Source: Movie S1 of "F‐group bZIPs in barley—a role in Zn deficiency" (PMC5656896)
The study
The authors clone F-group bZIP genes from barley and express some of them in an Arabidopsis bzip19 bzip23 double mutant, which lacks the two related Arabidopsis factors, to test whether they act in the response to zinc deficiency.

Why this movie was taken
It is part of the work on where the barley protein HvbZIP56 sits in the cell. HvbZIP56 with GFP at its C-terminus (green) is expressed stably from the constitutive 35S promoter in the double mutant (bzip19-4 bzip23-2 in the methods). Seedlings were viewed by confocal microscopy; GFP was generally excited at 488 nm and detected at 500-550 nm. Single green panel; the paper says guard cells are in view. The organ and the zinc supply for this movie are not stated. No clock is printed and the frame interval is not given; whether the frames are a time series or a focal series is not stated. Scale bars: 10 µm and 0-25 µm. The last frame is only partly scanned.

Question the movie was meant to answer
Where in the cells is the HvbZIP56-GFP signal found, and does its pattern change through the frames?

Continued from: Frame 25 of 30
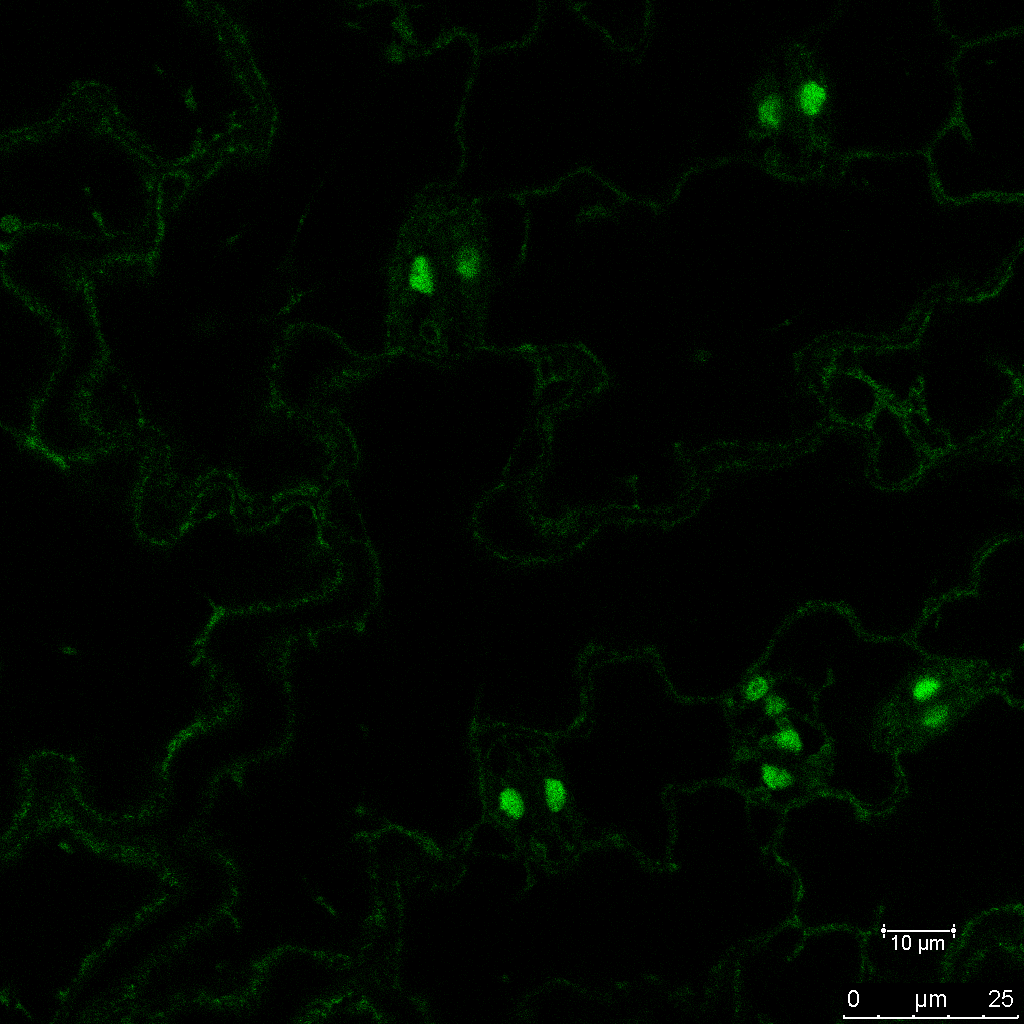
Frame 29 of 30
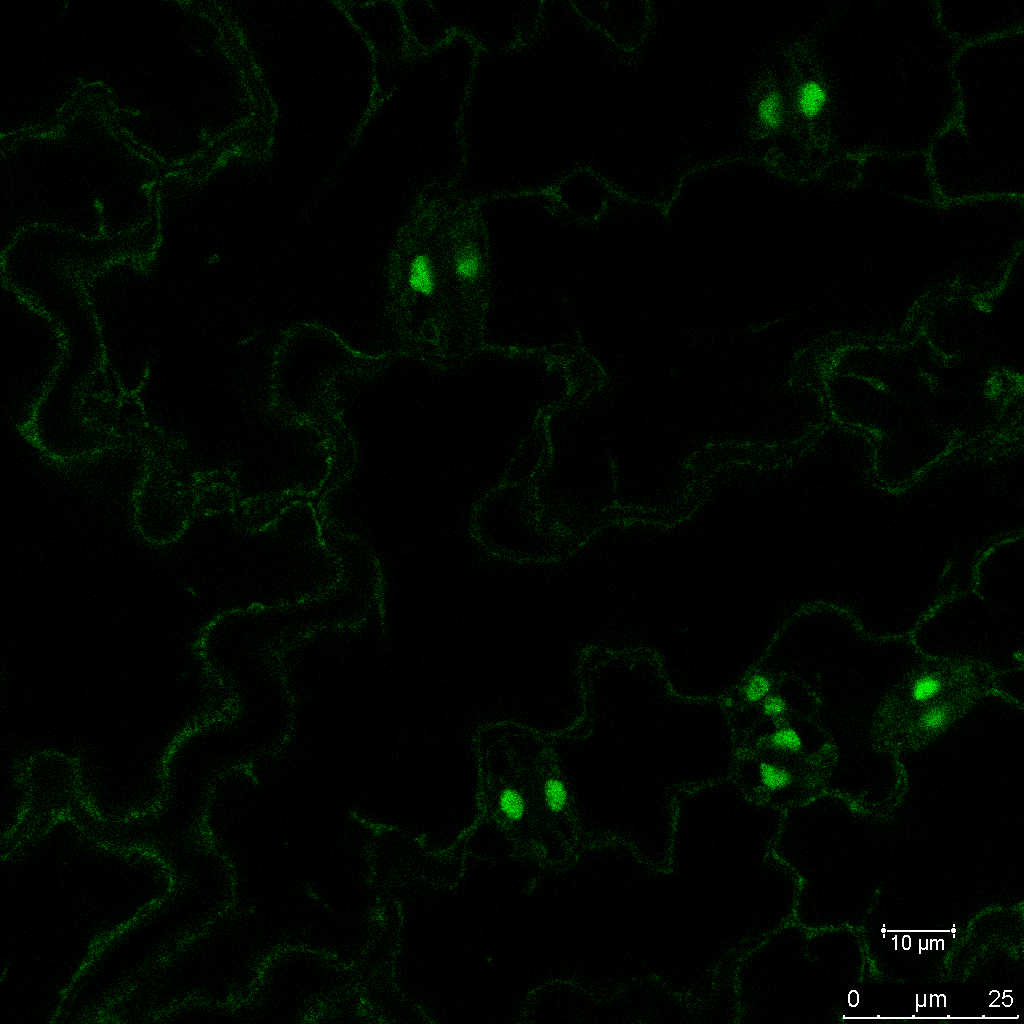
The pavement cell between the two right-hand stomatal areas is dismantling its branched cytoplasmic network. By frame 26 the branch closing off the pocket nearest the wall junction is gone and a long diagonal strand remains. That strand breaks at frame 27 and its middle fades through 28, leaving two short pieces in the vacuole by frame 29, while cytoplasm gathers at the far side of the cell. Streaming probably drained the strands into this peripheral layer, though some may have left the optical section.

Other strands change meanwhile. Right of the upper central stoma, the free strand disappears as cytoplasm bridges a nearby lobe, enclosing a pocket of vacuole about 6 µm wide by frame 29. On that stoma's other side, the thread faintly present at frame 25 becomes continuous at 26, almost 30 µm from a wall above, then shortens and thickens at its base. The last stub of the long strand above the lower central stoma is gone by frame 27.

The same guard-cell nuclei keep their strong HvbZIP56-GFP signal. This steady distribution does not rule out balanced import and export, nor does it show that the factor is activating genes; the zinc supply is also unknown.

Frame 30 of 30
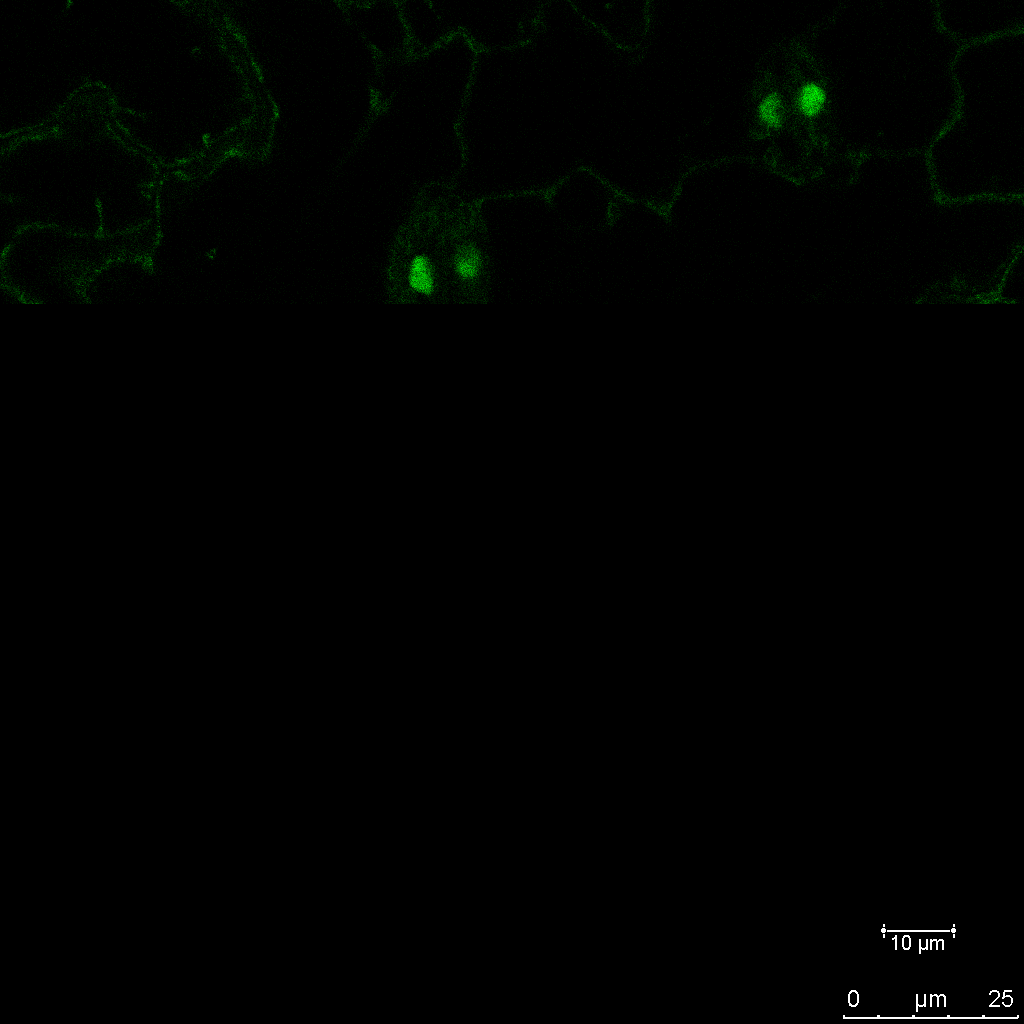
The pavement cell right of the upper central stoma is already reopening the vacuole pocket it had just enclosed. The cytoplasm closing the pocket's inner side is gone, leaving a stub about 3 µm long on the lobe. On that stoma's other side, the thread nearly parts between the wall and its branch point, leaving a small knot of cytoplasm with a fading tail that reaches no farther into the vacuole than before. Actin-myosin streaming probably drives both changes, though parts of these strands may have left the optical section.

Only the upper part of the tissue was scanned, so the dark remainder is not lost signal, and the lower stomata cannot be judged here. The two guard-cell pairs in the scanned part keep HvbZIP56-GFP in the same nuclei, far above their cytoplasm.

Over the movie, then, HvbZIP56-GFP is mainly nuclear in guard cells, with weaker cytoplasmic signal, and what changes is the pavement-cell cytoplasm. This shows the barley protein can accumulate in Arabidopsis nuclei. That it can stand in for bZIP19 and bZIP23 is not shown here but is reported from zinc-deficiency complementation and target-gene tests (PMC7307843); whether zinc alters its location needs other evidence.

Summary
HvbZIP56 belongs to a family whose Arabidopsis members bZIP19 and bZIP23 activate zinc-uptake genes when zinc is scarce, so it must enter the nucleus to act. Here 35S drives the GFP fusion in the mutant lacking both factors. From frame 1, the protein is concentrated in guard-cell nuclei, with weaker signal in the guard-cell cytoplasm and the thin cytoplasm around pavement-cell vacuoles. The pavement cells keep rearranging that cytoplasm, probably by actin-myosin streaming, the current model for transvacuolar strand dynamics (PMC4411111): short strands form and vanish by frame 9, a mass gathered in one vacuole by frame 17 thins into a spindle by frame 20 and is almost gone by 22, a strand of nearly 20 µm above the lower central stoma shortens from frame 16 and is gone by 27, and a bridge built by frame 22 becomes a branched network at 25 and is dismantled by 29. Guard-cell nuclei keep their strong signal throughout, to frame 29 in the lower stomata and frame 30 in the part scanned. No clock or interval is given, so only frame order, not rates, can be stated.

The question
The movie answers this partly. HvbZIP56-GFP is mainly in guard-cell nuclei, roughly 5 to 10 times brighter than nearby cytoplasm, as frames 1, 9, 20 and 25 show for all the stomata in view. There is no nuclear marker, but one compact body in each guard cell fits a nucleus well. The nuclear-cytoplasmic pattern shows no clear change: single nuclei vary by up to about a fifth, most where a nucleus also shifts, and the cytoplasm does not brighten to match. The shape of the pavement-cell cytoplasm does change. Steady cell outlines with moving strands suggest a time series, though focal drift could add to it. Pavement-cell nuclei are not identified, cleaved GFP could contribute to the faint signal, and balanced import and export would look the same. A nuclear and cytosolic pattern is also reported for HvbZIP56 and rice homologues (PMC7307843). Zinc responsiveness and gene activation are not tested here; in Arabidopsis and rice relatives, zinc supply did not change location (PMC6349776, PMC7307843), so a nuclear signal alone would not reveal zinc status.

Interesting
1. Sister guard cells often differ in nuclear HvbZIP56-GFP: in both upper stomata and the rightmost one, one nucleus stays brighter (frames 1-29), while the lower central pair is nearly equal. Expression or protein stability may differ between sisters, but unequal depth is as likely, and the dim nucleus of the upper central stoma has a softer edge, as one out of focus would. Low confidence; test with z-stacks, normalising to a nuclear marker such as H2B-RFP.

2. Guard-cell nuclei move and change outline slightly while the field drifts less than 0.1 µm. The brighter nucleus of the upper central stoma changes from a blunt oval (frame 1) to pear-shaped (frame 25); the left nucleus of the lower central stoma shifts about 0.9 µm by frame 20, and the lower nucleus of the rightmost stoma about 1 µm by frame 29. Cytoskeletal forces may be moving and reshaping nuclei. The change is fairly clear, the cause uncertain, since rotation or a shift in depth could mimic it. Test with timed z-stacks, an actin marker and latrunculin B.

3. The uppermost nucleus of the four-nucleus group has a dim centre about 1 µm wide (frames 1 and 25, and clear when all frames are averaged), probably a nucleolus that excludes the protein. Moderate confidence; test with a fibrillarin-RFP marker. Two nuclei of this group lie in a rounded guard-cell pair and two in the small cell space against its side; whether it is still developing could be checked with stomatal-lineage reporters.

